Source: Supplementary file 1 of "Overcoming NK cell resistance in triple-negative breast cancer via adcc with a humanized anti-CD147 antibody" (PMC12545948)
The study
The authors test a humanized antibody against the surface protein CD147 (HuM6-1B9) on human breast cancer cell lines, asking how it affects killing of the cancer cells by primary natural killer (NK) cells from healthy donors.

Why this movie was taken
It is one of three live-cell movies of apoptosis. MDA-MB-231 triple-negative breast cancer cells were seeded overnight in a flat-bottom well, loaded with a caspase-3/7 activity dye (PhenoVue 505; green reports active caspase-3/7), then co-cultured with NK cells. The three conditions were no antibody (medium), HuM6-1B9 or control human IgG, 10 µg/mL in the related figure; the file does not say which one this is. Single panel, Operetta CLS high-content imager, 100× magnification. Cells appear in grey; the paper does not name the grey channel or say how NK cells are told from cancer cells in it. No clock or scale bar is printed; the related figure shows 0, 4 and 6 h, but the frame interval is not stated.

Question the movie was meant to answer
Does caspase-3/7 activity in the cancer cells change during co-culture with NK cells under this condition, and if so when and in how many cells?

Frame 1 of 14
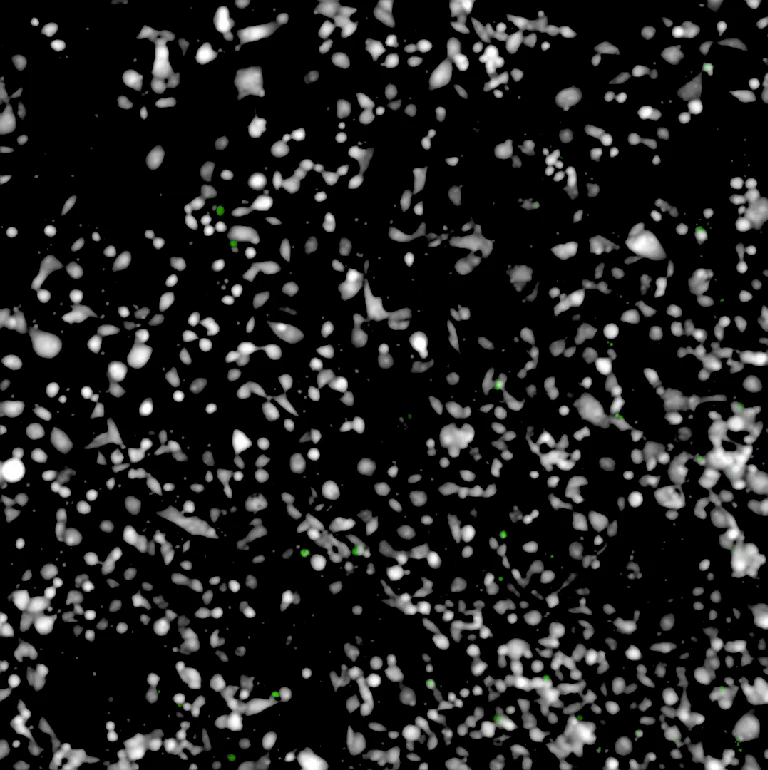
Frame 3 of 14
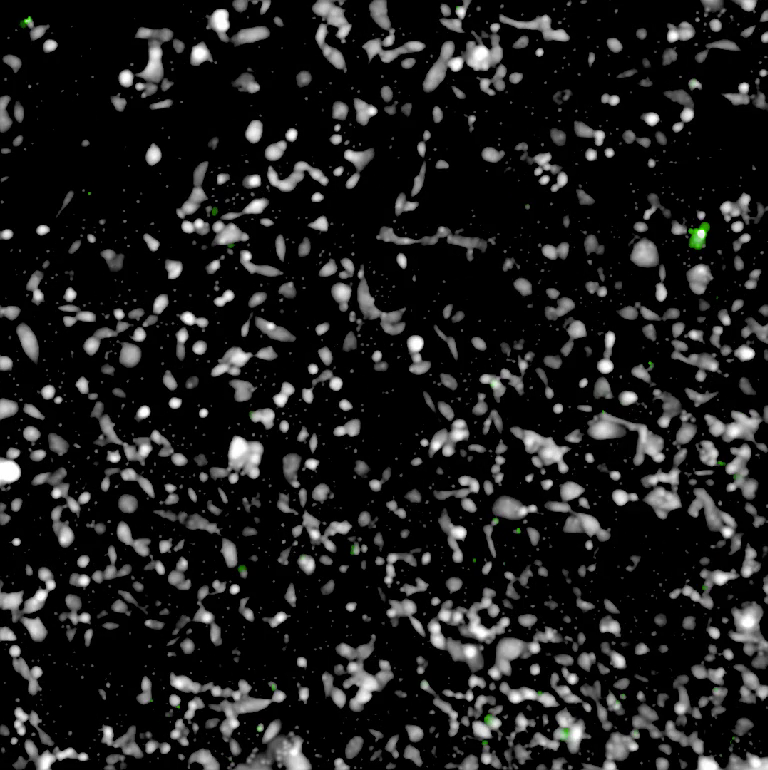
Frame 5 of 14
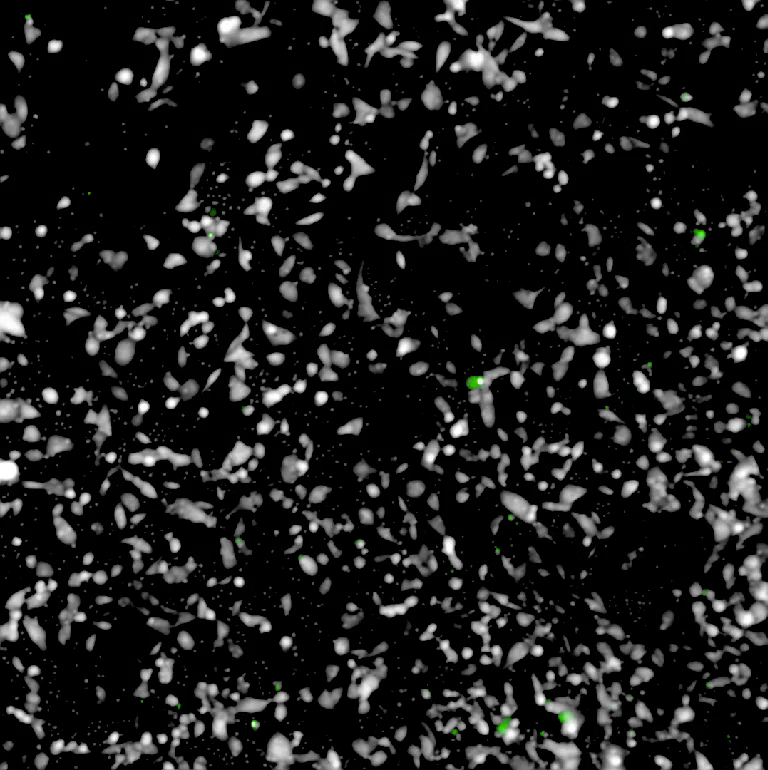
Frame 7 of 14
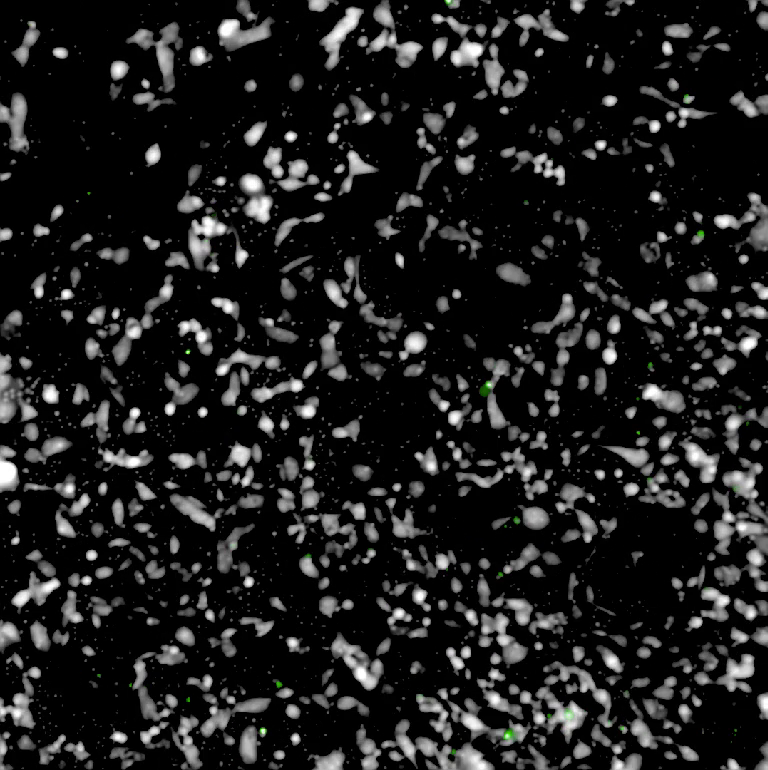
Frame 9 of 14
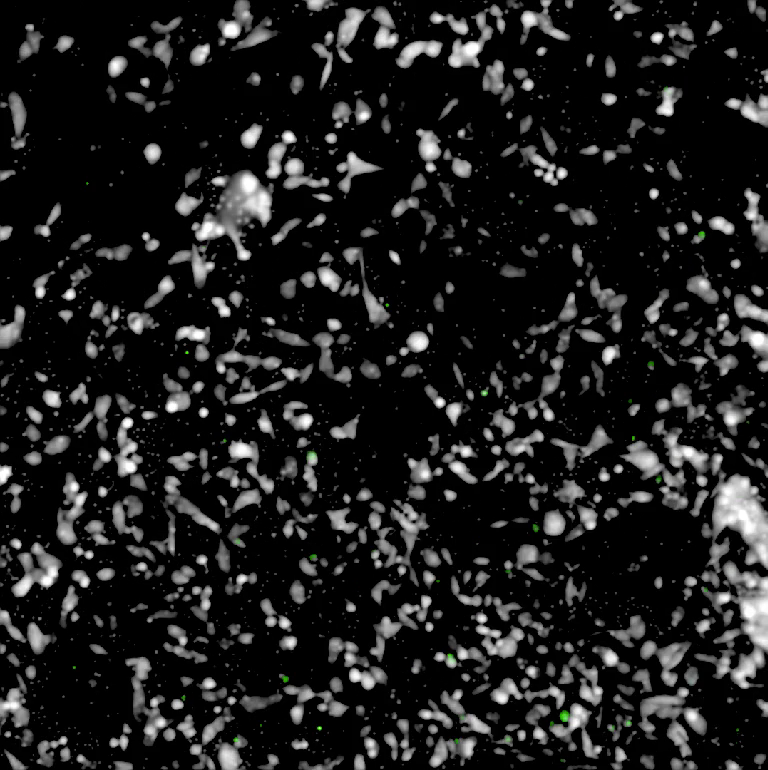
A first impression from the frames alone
Several large caspase flares start at a site that already held a small, weak caspase spot; at least one does not. Seen: a small positive spot sits at the place of the later central flare in frames 1-3, before it brightens at frames 4-5. A small spot also precedes the lobed body in frames 1-2. The cell left of centre and one in the lower-edge cluster are weakly positive at frame 9 before strengthening. The lower-right cell instead goes from negative at frame 9 to strong at frame 10. Known: effector caspase activation in one cell is usually switch-like, so a long weak phase is unexpected. Cytotoxic lymphocytes can deliver sublethal hits that add up. Inference: the weak phase could be local or sublethal caspase activity in the target, or a positive fragment or dying NK cell stuck to a target that dies later. These options mean very different things for how the assay is read. There are few cases, and chance overlap with drifting spots is possible.

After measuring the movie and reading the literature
Dying cells glow weakly before glowing strongly
In three movies of cancer cells mixed with immune cells, 44 of 56 large death-signal flares arose where a weak signal was already present one frame (about 30 minutes) earlier, most simply because a dying cell lights up in stages and then swells, although in this movie only one case clearly shows that and nearby debris is possible.

First, what cannot be settled: NK cells are unlabelled, there is one plane about every half hour, and no caspase inhibitor or NK-free movie. Whether an early spot lies inside the cell that later flares is therefore not directly testable.

The reader's observation is real. Five of seven large flares in this movie had green in the same footprint one frame earlier, against 0.5 to 1.2 expected by chance. This depends on definition: three of seven without a margin, three of nine at a lower threshold. The lower-right cell is a true exception, grey in its unclipped pixels at frame 9 and bright at frame 10. The two other movies agree: 33 of 42 (about 10 expected) in the one taken to be antibody-treated, and 6 of 7 (0.7 expected) in the one that matches the Medium panels. The total is 44 of 56, so 12 flares lack a detected weak stage. It is not specific to one condition.

The meaning is probably ordinary. Aligned to onset, median signal is near zero two frames before, about a tenth one frame before, then full. The left-of-centre cell shows a rim, faint whole-body green, then a bright ball. Of the 33 antibody-movie cases, I judged by eye, unblinded, that 23 show weak green on the body that then flares; ten are ambiguous. Many then push green lobes beyond the grey core. The weak stage is not just saturation, because unclipped precursor pixels are dimmer. I infer staged apoptosis followed by blebbing or ballooning.

Several results go against a single account. The central spot was present from frame 1, fell before the flare, and a compact body remained after the ball faded. The lobed cap is the same size before and after. An attached dead cell or fragment fits these, as does a residual core. Green in a ring just outside flare sites is mildly raised in two movies but not the third. Eleven of 44 precursors have an onset seen three or more frames earlier, and nine were there from the first frame; some of these are neighbours, but four look like long weak phases on one body. Late ballooning would explain them, but a held sublethal state is not excluded. Only four of 66 weak tracks here became flares; many may be debris, so this does not show survival.

The paper plots positive fractions only and tracks no cell. Gradual caspase-8 activation under primary NK attack is published (PMC5216932). What is left is a modest count in another cell line: a new case of a known kind.

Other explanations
1. Separate positive fragment, dead NK cell or dead neighbour beside a cell that dies later: about 0.22 as the main cause, favoured for the central case, open for the lobed one. For: central compact spot of 35-65 px before and a lone 52-px body at f8 after the ball fades; lobed cap 54-61 px before, 56 px after. Weak support from adjacency: green in a ring outside the flare site at t-1 in 21 of 42 (13.4 expected) in other2, 3 of 7 (1.3) in main, but 1 of 7 (0.86) in other3. Against: enrichment is much stronger inside the footprint than in the ring; left-of-centre and 23 of 33 montage cases show the flaring body itself green. A residual pyknotic core would look the same.
2. Sublethal or additive NK hits with a held low caspase state: about 0.07. For: long phases above. Against or untested: no NK marker, no contact timing, no proof that weak bodies are alive; the dye product persists, so a plateau does not show continuing activity.
3. Chance overlap: about 0.02 for the pattern; single HuM6 cases could be chance (about 22-24% expected by chance).
4. Display saturation, or focus change as cells round up: about 0.04 as main cause. Precursors are weaker in unclipped pixels, but masking over bright cores and the part of flare size due to focus were not measurable.

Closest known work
Nearest: PMC5216932 (opened at passages): primary NK cells kill U-2 OS cells largely through FasL, with gradual, step-wise caspase-8 activity before mitochondrial permeabilisation, while granzyme-B activity is abrupt. Same: slow and abrupt rises in NK-attacked adherent cancer cells. Differs: reporters inside the targets, caspase-8 instead of caspase-3/7, and pathway tests. Left as new: only a count of weak signals before flares in MDA-MB-231 co-cultures with a dye that does not identify the cell.
PMC8410835 (opened at passages): additive sublethal T-cell hits, measured as calcium, nuclear envelope and DNA damage, not a weak caspase phase.
PMC6092488 (opened at passages): granzyme and caspase reporters in single NK targets.
PMC8323222 (opened at passages): apoptotic and necrotic modes of killing by primary NK cells.
Abstract only: PMC9942801, survival after direct executioner-caspase activation; PMC5216131, caspase-3 cleavage of DFNA5 driving secondary necrosis.

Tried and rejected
Chance overlap (density-matched and local controls; a first control that excluded currently green sites was too lenient and was replaced). Drift. Clipping as the cause of weakness. Hidden green in the lower-right cell at f9 (dimmer pixels pure grey). Antibody specificity (present in all three movies). Threshold and footprint varied: other2 stays at 37/59 to 36/41 dilated, but main falls to 3/9 at 3000. The earlier figure of 16 of 44 long precursors mixed seen onsets with signals present from frame 1; it is replaced by 11 seen onsets and 9 already present at frame 1, of any length. NK versus tumour by size was not attempted: no ground truth.

